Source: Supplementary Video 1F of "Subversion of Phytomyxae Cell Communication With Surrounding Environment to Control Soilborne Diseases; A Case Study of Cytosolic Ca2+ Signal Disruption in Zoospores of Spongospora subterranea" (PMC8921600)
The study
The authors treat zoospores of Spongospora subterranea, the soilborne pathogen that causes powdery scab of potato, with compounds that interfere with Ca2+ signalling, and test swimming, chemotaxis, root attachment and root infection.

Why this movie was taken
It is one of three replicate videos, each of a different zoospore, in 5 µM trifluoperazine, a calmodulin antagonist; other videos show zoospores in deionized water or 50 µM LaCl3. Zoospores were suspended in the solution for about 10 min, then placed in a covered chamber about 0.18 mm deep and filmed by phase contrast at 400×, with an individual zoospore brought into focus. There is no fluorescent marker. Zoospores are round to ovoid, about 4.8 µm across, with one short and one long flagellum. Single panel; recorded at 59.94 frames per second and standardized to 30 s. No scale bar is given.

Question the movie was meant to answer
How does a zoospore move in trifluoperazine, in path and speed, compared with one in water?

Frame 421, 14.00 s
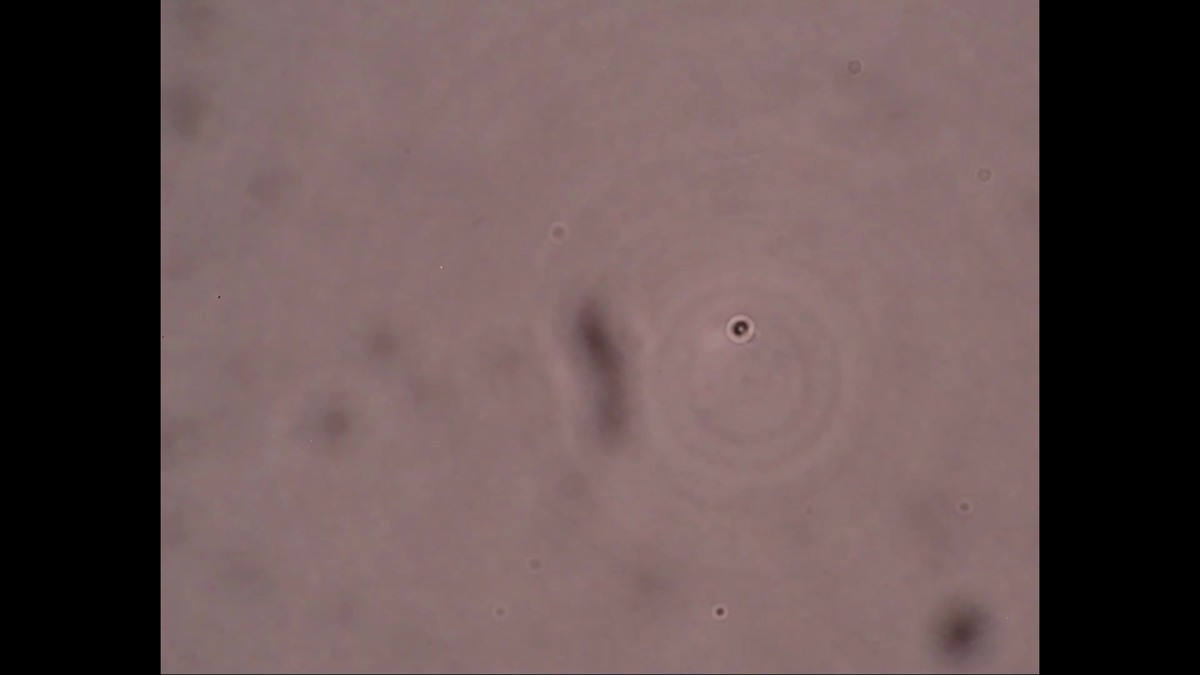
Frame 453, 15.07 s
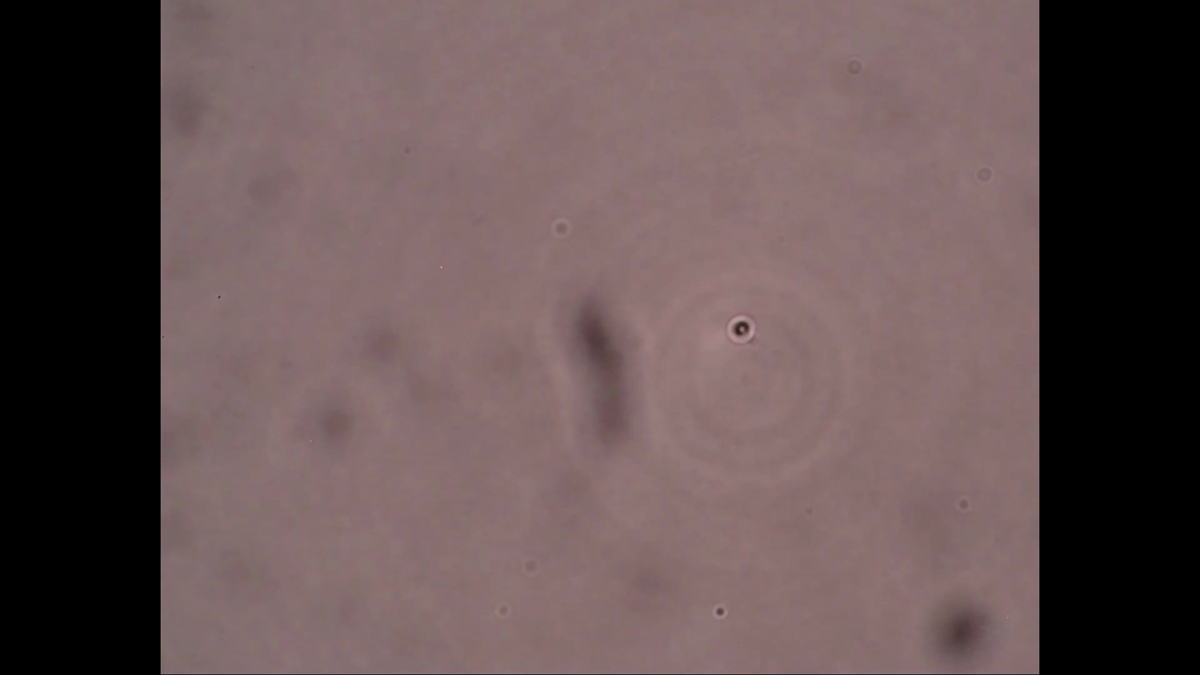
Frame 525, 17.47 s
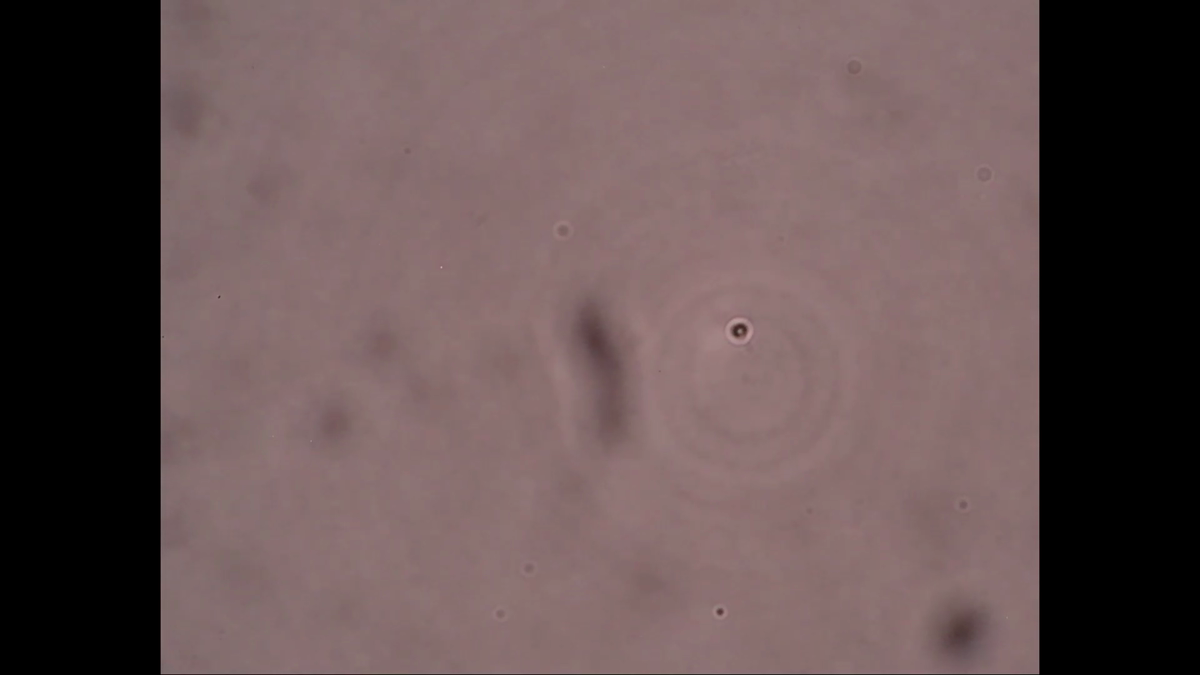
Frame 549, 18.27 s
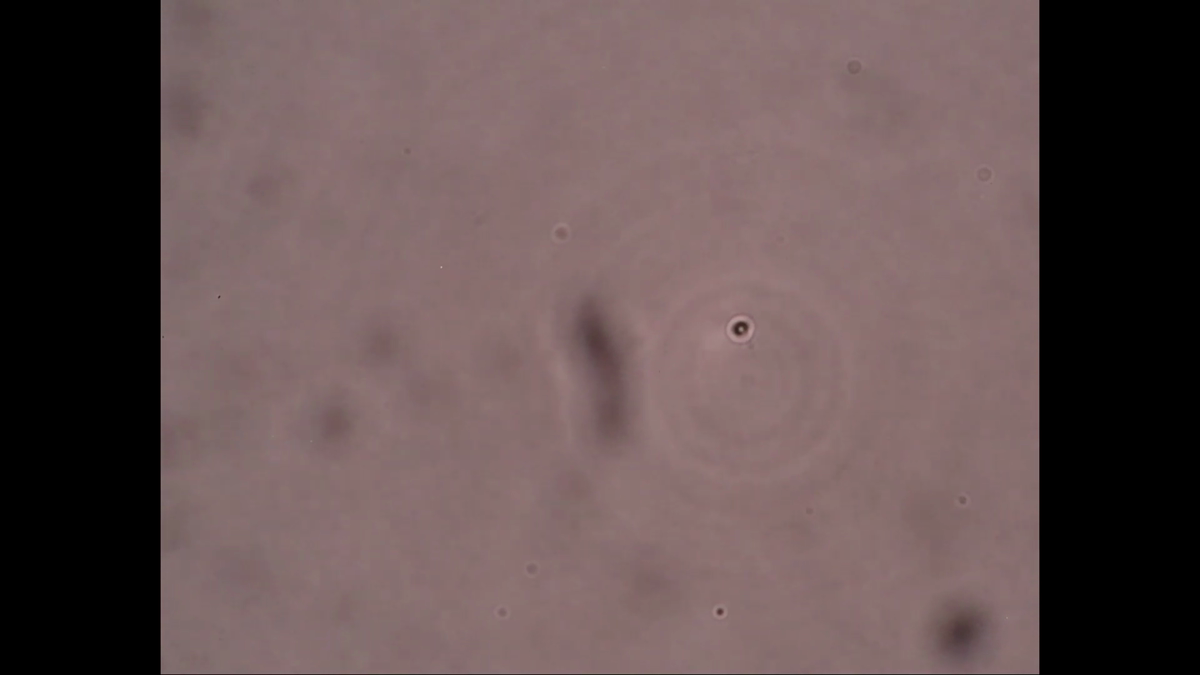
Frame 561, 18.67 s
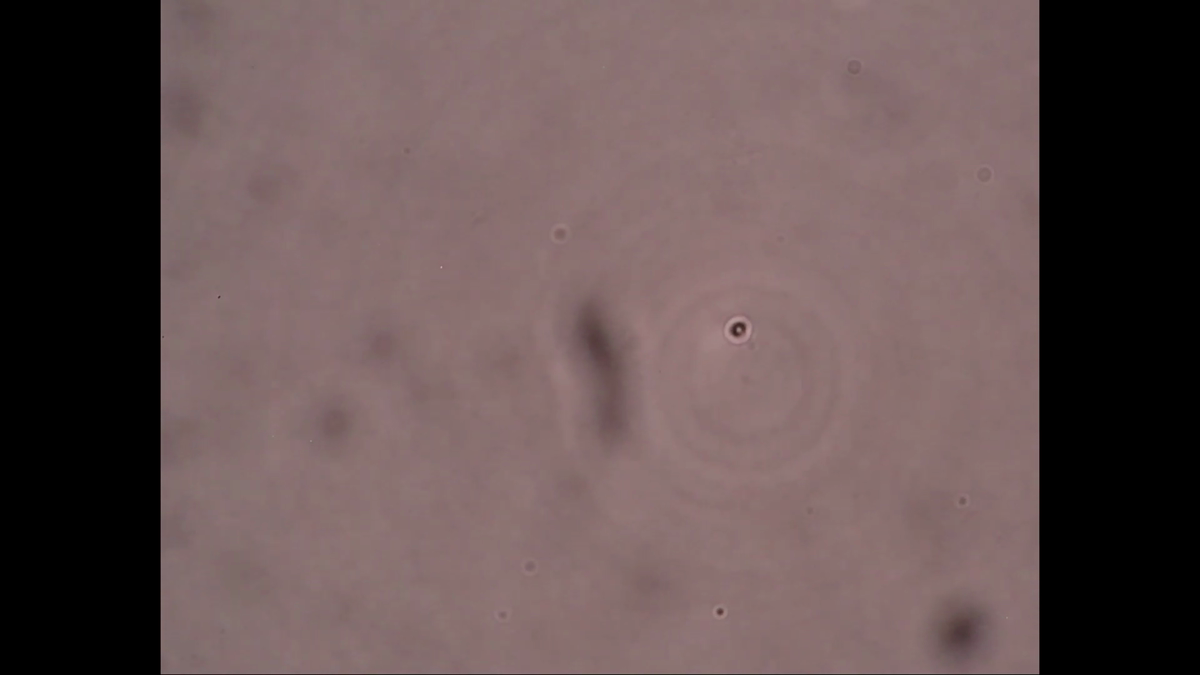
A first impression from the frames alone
A speck moves gradually outward from the parked zoospore before and during its restart. Seen: from about 13.4 s a faint speck sits at the edge of the parked cell, about 5-6 µm from its centre. It stands near 7 µm during the pause, 7-8 µm at 21.3-22.3 s and about 10 µm at 23.1-23.3 s. It stays on one side of the cell while more distant particles wander. The extension spans the late pause and the first pushes. Inference: this could be a flagellar tip, or debris on a flagellum, carried outward as a curled or stuck flagellum straightens. That would make the pause a flagellar conformation and its release the restart, rather than simple loss of dynein activity. A free particle near the cell, or a focus change that reveals the speck progressively, remains possible. The flagella are never resolved.

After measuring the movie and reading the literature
Jiggling speck later circles a restarting zoospore
In one movie, the speck beside a stalled zoospore is real and jiggles much like loose debris before circling the restarted cell, so it gives no evidence that an uncurling flagellum ends the stall, although attachment to a flagellum is not ruled out.

Some tests this question needs were not available: no flagellum is resolved, no flow was mapped, there is no tethered-speck control, and the water movie was not measured. The conclusion is therefore narrow and concerns one cell, one pause and one restart.

In 5 µM trifluoperazine a zoospore circles clockwise, stalls from about 11.5 to 21.3 s and resumes. The first reader saw a speck creep outward and suggested a curled flagellum straightening. The speck is real, visible in raw frames and on a background computed without the cell, reaching about 9 µm from the cell centre at 23 s. But it moves out and back during the stall, including one excursion near 17 s with no restart, and comes in again by 26.5 s. At the single restart the cell crosses its speed threshold at 21.3 s and the speck its distance thresholds at 21.7-22.3 s. Pause jitter overlaps these thresholds, so the order is weak, yet it gives no lead to the speck. After the first reader's window, the speck goes clockwise right round the cell.

In the stall it moves as much as four of four loose particles, while two of two fixed marks do not move. Its turning rate differs from the cell's loop in three of three arcs. In Video_4 one speck arrives from about 15 µm and one stays beside the cell without following it. I therefore favour debris not firmly attached to the cell, at about 0.6.

Several measurements go the other way. Relative to the cell, the speck moves less radially than tangentially. After restart it completes more than a turn nearly in step with the loop, faster than the body, and with a bearing clustered around the heading. It turns faster far out than another track does close in, which a simple whirl of fluid would not give. The Video_4 circling speck is nearly in step with its cell in one tracking and not in another. The stationary neighbour there is either stuck or argues against strong flow, and the incoming speck is fast enough to be a swimmer. Attachment to a flagellum therefore stays at about 0.3. That straightening ends the stall has no support.

Clear specks occur in one of four other movies measured. Figure 4 and the text show slow and fast phases but no speck. Particle displacement near flagellates is known in Chlamydomonas. Little is new: near-cell specks here should not be read as flagella without resolving one.

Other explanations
A. Debris on, or tip of, a flagellum. For: points (a)-(d) above, especially one near-synchronous turn at about 25-29 px, moving faster than the body. Against: free-particle-like mobility in the pause, unequal turning rates in 3 of 3 arcs, distance shrinking as well as growing. A limp or beating flagellum need not be rigidly locked to the body, so neither mobility nor slip excludes it. About 0.3.
B. A curled flagellum straightens and thereby ends the pause (first reader). Needs A, outward movement before thrust, and a visible flagellum. In 1 of 1 restarts the cell crossed its threshold first (weak); the flagellum is unresolved. Included in A; about 0.03 on its own.
C. Focus revealing a fixed speck: summed cell darkness drops only from about 7,660 at 22 s to 7,378 at 23 s, while the speck shifts in the lab from about (749,348) at 20 s to (728,367) px at 23 s. Focus may change contrast, not produce this shift. About 0.03.
D. Halo or background artefact: seen outside the halo in raw frames and on a masked background. Rejected for 16.5-26.5 s, possible under about 18 px. About 0.02.
E. A swimming bacterium nearby: not tested. About 0.05.

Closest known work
PMC4992151 (opened): micron-sized particles near swimming Chlamydomonas alternate Brownian motion, loop-like perturbations and entrainment, which the authors consider likely to be generic for front-mounted flagella. Same: a particle that looks Brownian and is at times displaced near an active flagellate. Differs: here one particle goes round a nearly stationary plasmodiophorid, and the carrier is not identified. What is left as new is only this single instance in another organism, with an unproven cause.
PMC8921600 (opened): source paper, reports the slow-fast movement, not the speck.
PMC9068220 (not opened): by abstract, flagellar roles in Phytophthora zoospores. PMC10004597 (not opened): by abstract, theory of beads driven by flagella, related to rival A.

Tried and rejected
First crop missed the cell. Percentile background left ghost rings, replaced by a cell-masked median. The Viterbi path stuck to its inner radius outside about 12.5-26.7 s and is not used. The first Video_4 tracker lost the incoming speck and, on the orbit, gave 54 against 141°/s; relinking from detections gave 124 against 120°/s, so that rate depends on the tracker and is not used as support. Two nearby specks after frame 341 in Video_4 cannot be told apart with confidence. My earlier reading of the Video_4 stationary speck as showing flow transport was wrong: it shows only non-attachment to the cell. A fixed heading-locked position was rejected: near 0° after restart, 41-76° before it in the two arcs. Needed but not run, because the call budget was used: restart alignment in other movies, the polar test in water, and flow mapping with several neighbours. Three literature searches found nothing closer.

